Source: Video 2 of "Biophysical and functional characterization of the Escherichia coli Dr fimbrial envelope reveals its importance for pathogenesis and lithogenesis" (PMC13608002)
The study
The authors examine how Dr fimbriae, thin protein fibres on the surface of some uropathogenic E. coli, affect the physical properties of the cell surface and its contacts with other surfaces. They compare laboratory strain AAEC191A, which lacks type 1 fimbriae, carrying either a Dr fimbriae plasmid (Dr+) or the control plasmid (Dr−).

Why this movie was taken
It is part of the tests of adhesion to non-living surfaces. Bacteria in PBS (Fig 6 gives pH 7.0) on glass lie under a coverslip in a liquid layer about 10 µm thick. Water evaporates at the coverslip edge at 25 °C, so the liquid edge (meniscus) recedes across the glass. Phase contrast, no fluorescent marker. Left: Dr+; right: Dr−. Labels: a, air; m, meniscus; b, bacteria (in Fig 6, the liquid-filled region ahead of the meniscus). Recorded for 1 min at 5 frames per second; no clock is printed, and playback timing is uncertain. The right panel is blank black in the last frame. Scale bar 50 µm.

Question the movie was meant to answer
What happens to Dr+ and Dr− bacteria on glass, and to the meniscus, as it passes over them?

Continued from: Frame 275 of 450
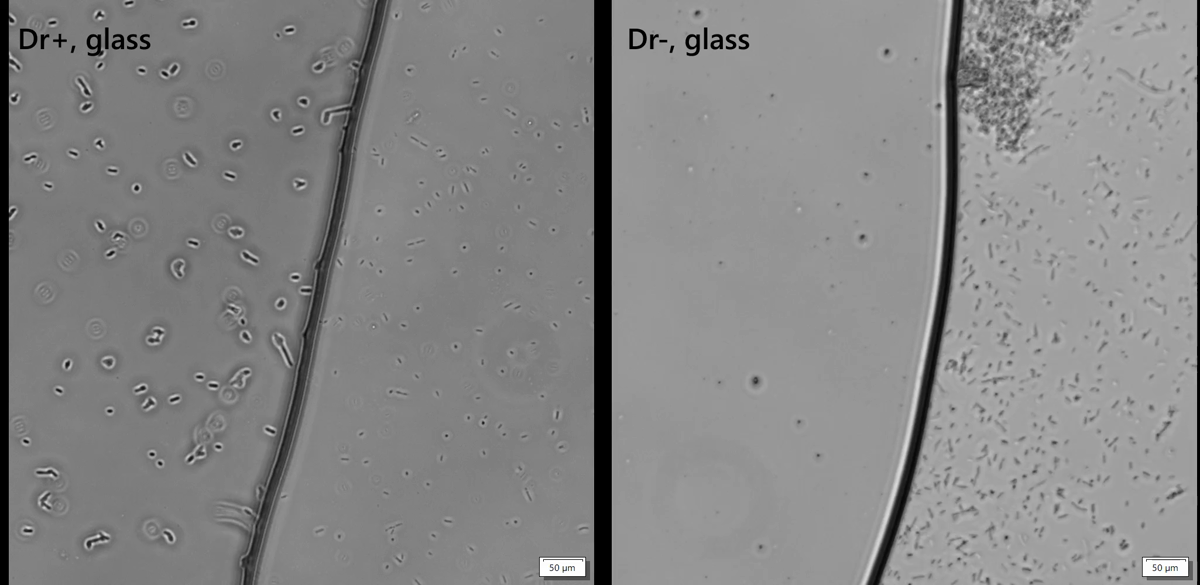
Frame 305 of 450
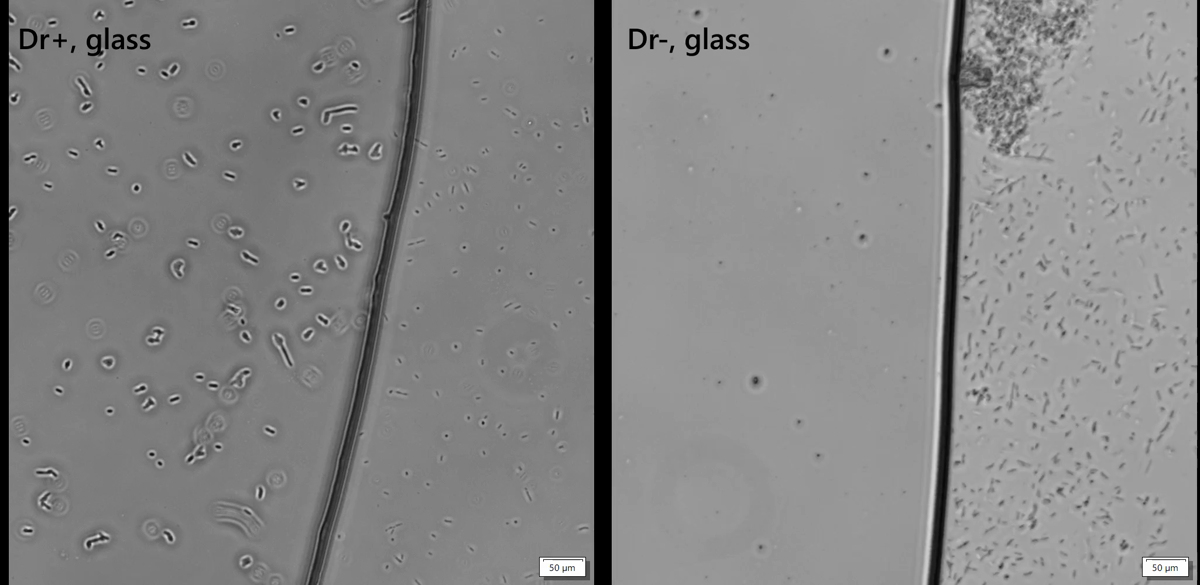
Dr+ cells stay on the glass even as their meniscus enters a faster slip phase, so retention does not depend on a slow-moving edge. The line gains roughly 60–80 µm, faster than the Dr− edge was moving when it dislodged the first anchored clump. It releases its lower kink and the curved rod early, and a cluster higher up then holds a fresh kink, letting go only after the line below has bent past it. About a dozen rods and small clusters emerge almost where they first met the edge, and the submerged cells ahead do not drift. This supports firm attachment, probably through many weak, non-specific contacts, with pins failing one after another.

The Dr− meniscus hardly moves beside the large aggregate, but its lower stretch creeps and then lunges about 45–60 µm, straightening the edge. The zigzag cluster first drifts away from the aggregate, then turns back and away from the air as that lunge begins, so the moving edge probably drives the local flow. The crossed group shifts its orientation slightly but stays at its spot, about 20 µm from the edge, so it is still attached. The aggregate may be slowing the edge locally, though uneven evaporation could too.

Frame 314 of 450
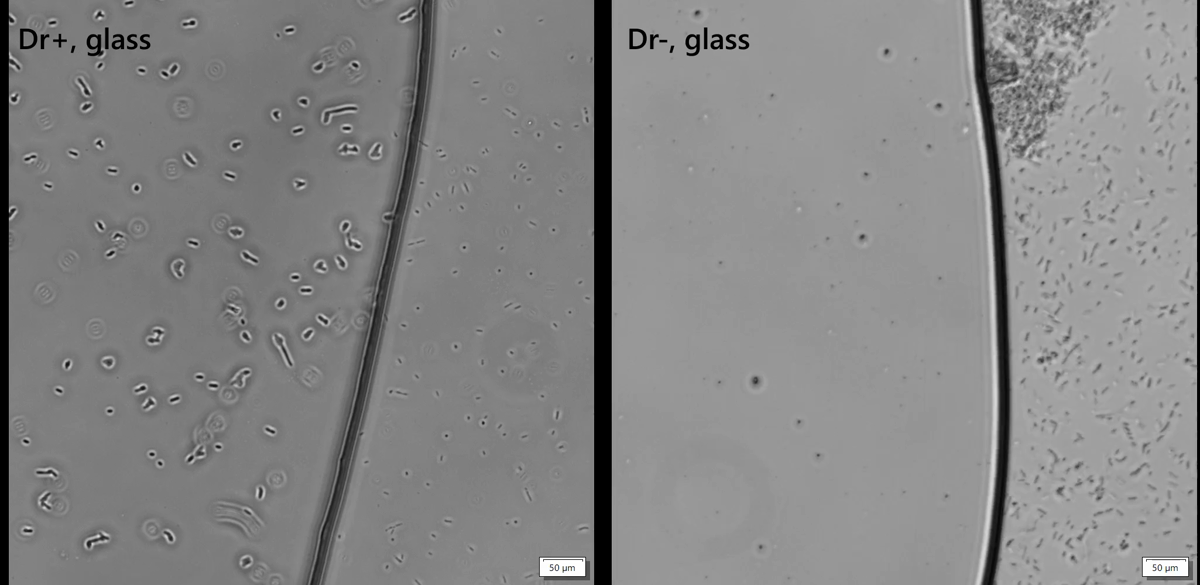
The crossed Dr− group, attached until now, gives way when the liquid edge reaches it: it is still in place as the meniscus closes in, then its site passes into air empty and loose cells move ahead of the edge. Its grip, like that of the earlier clumps, probably withstands flow but not the interface. The large aggregate seems to hold back the edge locally without gripping the glass firmly. Beside it the meniscus barely moves at first, while the stretch below runs ahead and bulges toward the liquid. The held stretch then slips about 30–45 µm, carrying the nearby part of the aggregate with it, while the lower edge gains roughly 75 µm. A snag just below smooths out, leaving a tiny speck, and a small round object keeps its place in air. The compact zigzag cluster travels ahead of the edge with rods around it, so bulk flow can carry clustered as well as single cells without direct contact.

The Dr+ line returns to a near-stall, creeping only a few micrometres and keeping a small kink at an object on its upper stretch. Exposed and submerged cells stay in place, so its faster slip was temporary, as expected if another set of attached cells now pins it.

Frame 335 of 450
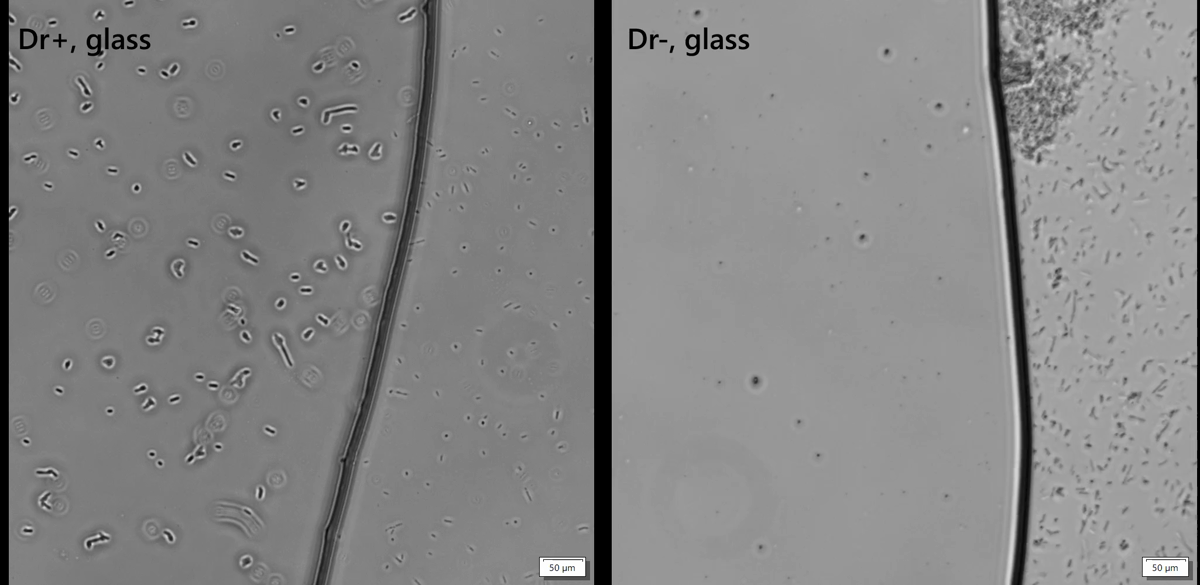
The Dr− cells are now being swept along the meniscus toward the large aggregate as well as away from the air. Two loose clusters, the nearer one with a long rod that swings into line with its path, travel roughly 85-105 µm along the edge without touching it, while a long chain farther out moves much less. The lower edge recedes about 35 µm, but the stretch beside the aggregate only about 15-20 µm, so liquid displaced by the faster stretch probably flows toward the slower one and carries the cells with it. The aggregate's near side moves with the edge while its far margin shifts less, so it may be compacting. A single tiny speck emerges in air.

The Dr+ line creeps only about 5-10 µm. It lets go of the object on its upper stretch, leaving it in place, and sharpens a kink at another object lower down. This hand-over supports successive pinning by firmly held cells, though the new object's identity is uncertain.

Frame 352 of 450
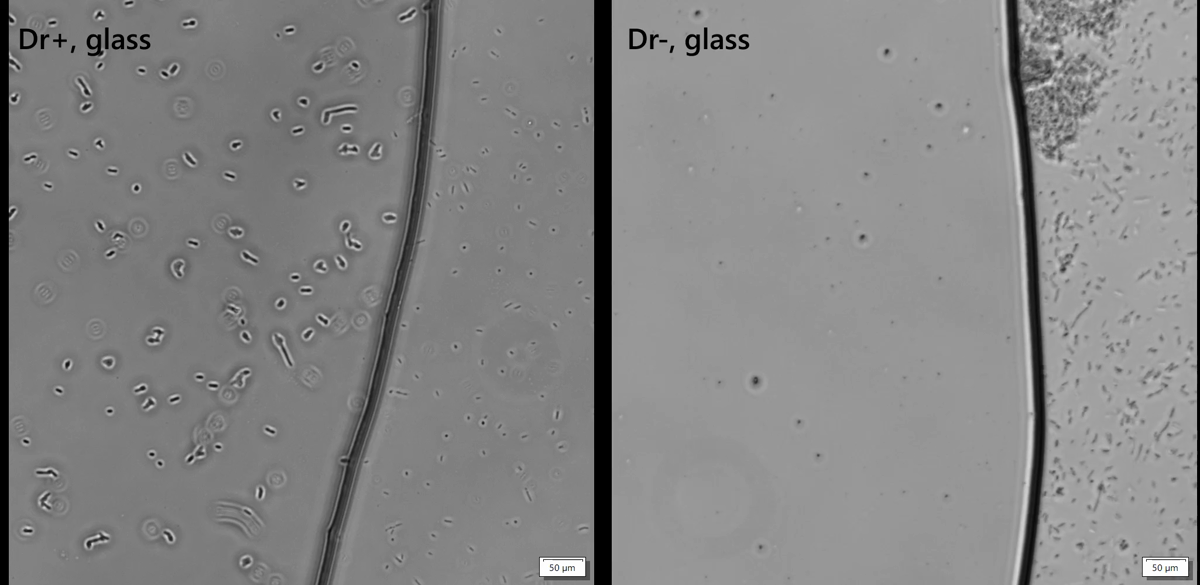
The sideways flow of Dr− cells toward the large aggregate fades as the meniscus there catches up. The stretch beside the aggregate creeps, then speeds up to gain about 25 µm, while the lowest part of the edge now recedes only about 11–14 µm. The compact cluster ahead of it first drifts roughly 15 µm along the edge, then almost stops and shifts only slightly away from the air. This timing supports flow driven by uneven recession, though changing evaporation could contribute. The aggregate travels too, its far side somewhat less than the edge, so slight compaction remains possible. A small notch below it moves with the meniscus, so nothing fixed to the glass is holding it there. No clear new cells are left behind.

The Dr+ line creeps only a few micrometres. The object at its lower kink now protrudes on the air side in nearly the same place, so it is probably an attached cell or cluster still pinning the liquid. Neighbouring cells hold their positions on both sides.

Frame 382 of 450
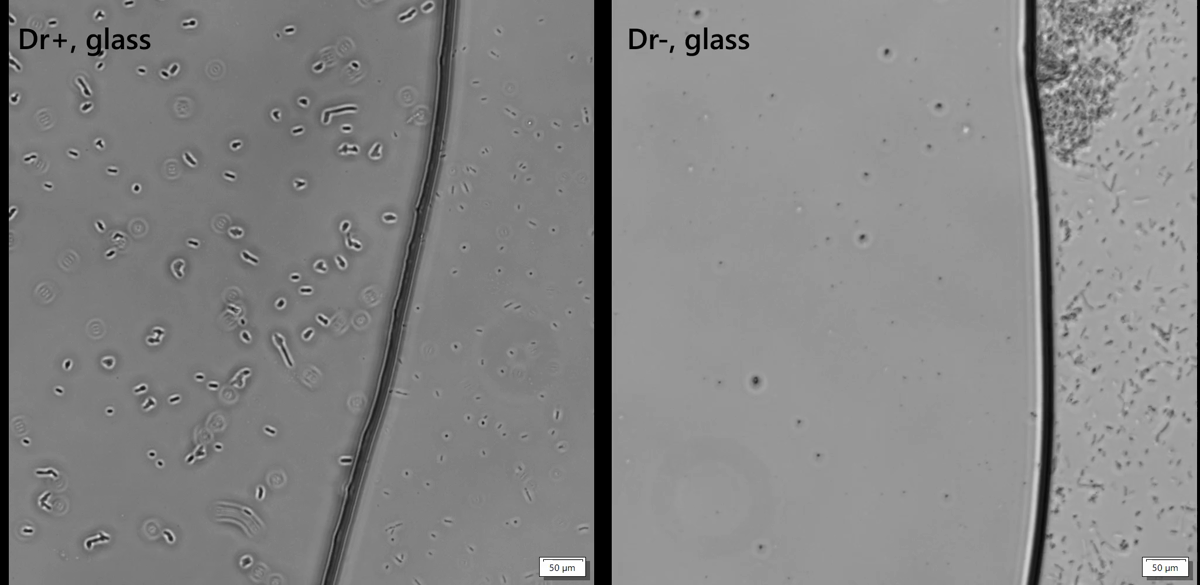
Flow near the Dr− edge has reversed: cells that were drifting toward the large aggregate now move away from it. The edge beside the aggregate recedes another 20-25 µm or so, while its lower stretch covers only about 10 µm, so the lag has largely closed. The compact cluster barely moves at first, then travels roughly 50-70 µm along the edge, with neighbouring rods moving the same way, while rods just beyond the aggregate shift little. This fits my earlier idea that the faster-receding stretch displaces liquid toward the slower one. However, the drift continues once the edge almost stalls, so evaporation-driven circulation probably contributes. No clear new cells are left in air.

The upper Dr+ line slips about 15-20 µm early, then creeps and develops several small kinks. Late in the interval it releases the object at the lower kink, which stays in its original place, strengthening the case for an attached cell or cluster. Other exposed and submerged Dr+ cells also hold position.

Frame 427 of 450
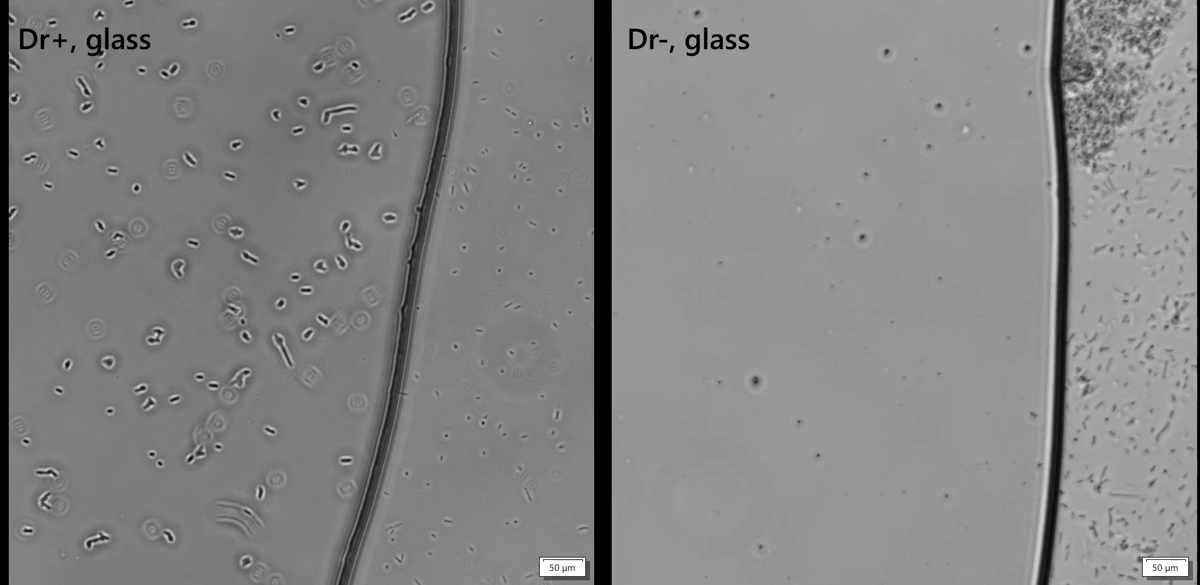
The Dr− cells keep withdrawing with the liquid, but a few small objects now resist it. One near the large aggregate first snags the edge, then sits alone in air; another, already at the lower edge, stays in place as the line moves off, and a third is just emerging. They could be attached cells, debris or residual droplets. The edge beside the aggregate creeps, then surges late to gain about 25–30 µm, while its lowest part gains roughly 10 µm. The aggregate moves with it, its far margin almost as much, so further compaction is not evident. Flow now differs with distance from the air: the compact cluster near the edge keeps drifting away from the aggregate, by roughly 90–100 µm, while a cluster farther into the liquid drifts about 20 µm back toward it and then stalls. That again fits evaporation-driven circulation. Cells near the edge seem to thin out just beyond the aggregate, probably through uneven flow.

The Dr+ line slides about 15–20 µm at its lower end, fully exposing a cell and an object that kinked it, both in place. Its upper stretch barely moves and keeps several small kinks, as if pinned by several attached cells. Submerged Dr+ cells do not drift.

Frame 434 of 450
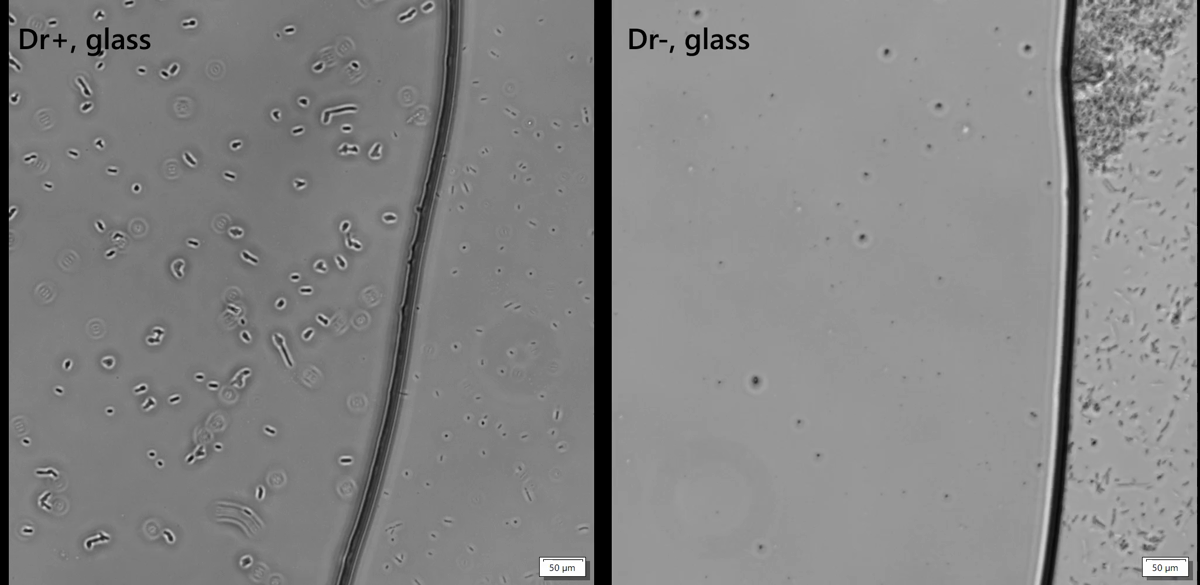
The Dr− liquid edge withdraws steadily rather than in surges, and it still takes nearly all the cells with it. It recedes roughly 11–14 µm beside the large aggregate but only about 5 µm at its lower end. The aggregate's near side and tip move along with the edge, with the tip also shifting slightly along it, so it remains poorly anchored. A long rod and its neighbours lower down drift away from the aggregate again, while the cluster farther into the liquid moves only a few micrometres the same way. This again fits liquid being displaced from the faster-receding stretch toward the slower one, with evaporation-driven circulation perhaps adding to it. The small object just below the aggregate stays in place as the edge moves farther off, and a slight notch persists nearby, probably a weak snag.

The Dr+ line and cells on both sides do not visibly move, consistent with a continued stick phase, though slower local evaporation could contribute.

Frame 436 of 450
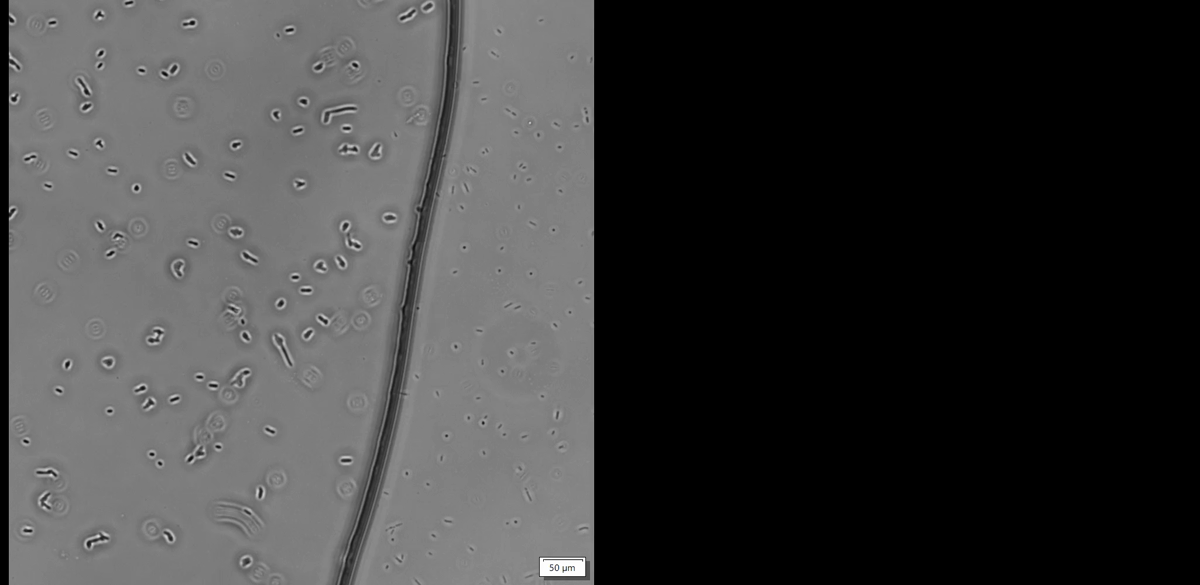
The Dr+ cells and their liquid edge do not visibly change: exposed cells keep their places in air, submerged cells do not drift, and the small kinks persist where the edge probably remains pinned. So brief an interval adds little beyond showing that the stick phase continues. The Dr− recording has ended and its panel is blank, so the fate of its aggregate and remaining cells cannot be followed further.

Up to that point, most Dr− cells had left with the liquid, while Dr+ cells stayed on the glass through both slow creep and faster slips. Since Dr fimbriae are the intended difference, they probably strengthen non-specific attachment enough to withstand the passing interface. The movie cannot show which molecular contacts are responsible, and differences in cell density, flow and evaporation between the samples remain uncontrolled here.

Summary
Evaporation draws a liquid edge across two E. coli populations, setting each cell's grip on glass against the pull of surface tension. Times are frame numbers; every third frame repeats its neighbour, so the file holds about 300 images, matching 1 min at 5 per second. Dr+ cells hold throughout: a long rod pair submerged at frame 1 sits in air at the same place by frame 352, and cells exposed at the start are still there at frame 436. Their meniscus advances about 240 µm at mid-height by stick and slip, notably at frames 178–191 and 275–305, probably because attached cells pin it one after another.

Most Dr− cells drift by frame 56, before any meniscus arrives. The edge enters near frame 120–125 and sweeps them away, covering nearly 600 µm with surges at frames 240–253 and 305–314. Three attached groups resist the flow but give way when the edge touches them: the anchored clump (frames 191–203), a smaller clump (215–217) and the crossed group (311–314). A large aggregate rides the edge to frame 434. Flow carries many cells without direct contact, and a few small objects remain behind.

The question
Dr+ cells stay on the glass as the meniscus passes, and the meniscus becomes kinked around them, alternating near-stalls with slips. Most Dr− cells leave with the liquid, while the edge stays smoother and leaves nearly bare glass. The Dr− edge also surges, so jerky motion alone does not mark pinning by cells; the kinks do so better.

The movie answers what happens clearly: frames 1, 191, 352 and 436 show Dr+ retention, and frames 167–253 and 352 show Dr− clearance. Edge speed is unlikely to explain the contrast: Dr+ cells hold through a slip (frames 275–305) faster than the Dr− edge that dislodged the anchored clump (178–203). It answers why only partly. Dr fimbriae are the intended difference and probably strengthen non-specific attachment, but cell density, flow and evaporation also differ or are uncontrolled. Pinning by individual cells is inferred from kinks that release where objects remain (frames 56–191 and 352–382). There is one field per strain, although the study's polystyrene recording shows the same contrast.

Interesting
1. Dr− cells cohere without gripping glass: the aggregate travels hundreds of micrometres with the edge. Adhesins such as antigen 43, known to clump E. coli (PMC6668479), or shared matrix could hold it together, or capillary crowding alone could. The movement is certain, the cause is not. Deleting agn43, or rewetting the aggregate to see whether it disperses, would separate these.

2. Faint ringed objects stay fixed among the exposed Dr+ cells. They are probably Dr+ cells on the opposite surface: in the polystyrene recording, similar rings sharpen into cells when focus is moved from the polystyrene to the glass. That would mean attachment to both surfaces, including against gravity. I am fairly confident; focusing through the liquid layer here would test it.

3. A minority of Dr− cells resist flow yet fail at the interface, and small objects persist in air, one of them within about 10 µm of where the anchored clump sat. This could reflect varied surface chemistry, another adhesin or simply debris. The uneven grip is clear, the identity of the residues is not. Viability staining after passage, then regrowing and retesting the retained cells, would show whether they are bacteria and whether the grip is heritable.

